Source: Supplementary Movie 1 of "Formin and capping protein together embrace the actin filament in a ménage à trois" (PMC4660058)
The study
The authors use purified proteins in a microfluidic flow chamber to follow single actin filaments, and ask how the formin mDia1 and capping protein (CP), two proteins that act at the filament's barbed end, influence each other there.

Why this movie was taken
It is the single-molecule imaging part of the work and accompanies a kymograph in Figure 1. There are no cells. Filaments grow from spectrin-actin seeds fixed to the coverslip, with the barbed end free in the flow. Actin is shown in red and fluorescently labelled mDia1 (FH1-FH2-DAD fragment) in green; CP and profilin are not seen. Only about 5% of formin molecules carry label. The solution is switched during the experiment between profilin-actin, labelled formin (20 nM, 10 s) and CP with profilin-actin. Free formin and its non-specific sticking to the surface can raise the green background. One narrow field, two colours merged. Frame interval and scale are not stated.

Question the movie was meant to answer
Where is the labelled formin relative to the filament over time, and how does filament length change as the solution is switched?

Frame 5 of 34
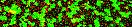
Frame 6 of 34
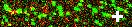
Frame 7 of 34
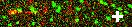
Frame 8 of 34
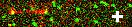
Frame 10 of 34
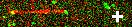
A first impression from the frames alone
The arrest may be far too short for CP alone on a barbed end. Frames: arrest lasts about 17-18 intervals, with release about 12 intervals after the minus mark. The dense formin flood fills essentially one frame and is clearing in the next. Knowledge: the pulse was 10 s, and CP normally stays on a bare barbed end for many minutes or longer. Inference: if the interval is of the order of the pulse, the arrest lasted only minutes, so formin may speed CP release as well as tolerate CP. The interval is not stated, and a long interval could also catch the pulse only once, so this is suggestive only.

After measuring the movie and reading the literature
Formin hastens cap release: already the paper's result
One actin filament end carrying formin stayed stuck for only about two minutes after being capped, whereas a cap alone usually lasts more than an hour; the source paper already measures and reports that formin speeds cap release about tenfold or more.

A growing actin filament stops when capping protein (CP) binds its barbed end, and a bare capped end normally stays stopped for a long time. The first reader noticed that one end carrying labelled formin stopped only briefly, and guessed that formin might hasten CP release if the frame interval was short.

What this movie cannot do comes first. It holds one filament, chosen by the authors, with CP unseen and no bare-end control; neither movie of the paper supplies one. Cause and mechanism are therefore untested here.

The observation holds for that 1 filament. The tip grows at 9.4 pixels per frame, halts at x = 74.1 +/- 0.3, and regrows at 9.1. The halt lasts 18.2 intervals and ends about 12.4 after the marker changes to minus. A second test, without searching for the spot, finds it above 95% of background positions in 18 of 18 halted and 6 of 6 regrowing frames, and in 3 of 4 earlier ones. Red signal beyond the halt point appears only from frame 30. A stricter window test left frames 9, 18, 31 and 32 doubtful.

The interval is about 7 s from Fig. 1c, or 7.5-7.7 s from growth rate, though the two share a length scale. The halt thus lasted roughly 125-138 s, and 85-94 s after CP was removed. A bare cap would leave within 85 s with probability 0.017. A formin-bearing end would restart within it with probability 0.12. That ratio of about seven is modest, and selection of the filament weakens it further.

The decisive data are the paper's. CP leaves bare ends at 2.0e-4 per second (n = 40) and mDia1-bearing ends at 1.8-6.2e-3. The text states a 9-10-fold increase, Fig. 2c plots 76 complexes, Fig. 3 and Supp Fig 9 vary formin, and the abstract and Discussion state the conclusion. The companion paper, seeing both proteins, reports complexes of 171-199 s; a later study reports 149 s. Our halt fits these.

Measurements that sit awkwardly: the formin bar in Fig. 1c is 5.8 s against a stated 10 s, and the CP bar implies 93 rather than 85 s. Neither rescues ordinary bare-end release. Movie 2 pauses and restarts by eye, but my tracker failed on it.

Verdict: the observation is correct, the reading is right on the paper's populations, and it is the paper's own central result. Nothing is left as new.

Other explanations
1. Ordinary slow CP release, picked because it restarted: P 0.017-0.025 per filament, not excluded by the movie since selection is unknown; the population curves exclude it as the general rule. About 8% for this filament.
2. Long frame interval: against, 7-8 s from two estimates sharing one length scale; even 11.7 s gives P 0.029-0.042. About 2%.
3. Arrest not due to CP (sticking, flow): arrest begins about 4.7 intervals after plus, and CP is invisible, so the movie alone cannot exclude it; against, arrest rate rises linearly with CP in n = 36, 27, 29 filaments (Fig. 1d; Supp Fig 3). About 4%.
4. Several bind-release cycles during the plus frames: cannot be excluded; does not affect the 12.4 intervals afterwards.
5. Formin swapped: mean spot brightness 128, 121, 112, 100 in successive blocks (SD 12-24) shows no loss, but a slow decline and one-frame gaps mean exchange between frames is not strictly excluded. About 1-2%.

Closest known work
Nearest: PMC4660058 itself (opened; results, discussion and methods), same finding with population rates; nothing is left as new. PMC4660045 (opened, passages): both proteins labelled, N = 171 complexes; those ending in CP loss last 199+/-36 s (N = 51), in mDia1 loss 171+/-24 s (N = 67); it sees CP directly. PMC10326068 (opened, passages): lifetime 149+/-12.4 s (n = 110 complexes), restates about 10-fold faster CP loss, adds twinfilin (35 s). PMC11117073 (IQGAP1; search abstract only).

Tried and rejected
Unguided tip search jumped to stray spots after release; guided search left frames 9, 18, 31-32 doubtful; replaced by a fixed-position test, where frame 7 still misses. Red step fits were too noisy in frames 26, 31, 33-34. The 10 s pulse was rejected as a clock: it leaves a several-frame tail and the figure bar disagrees with it. Movie 2 band tracking failed. My first draft compared a bare cap with any resolution of the complex (0.4-0.65); the fair figure, restart only, is 0.12. Its lower odds for selection were also raised.

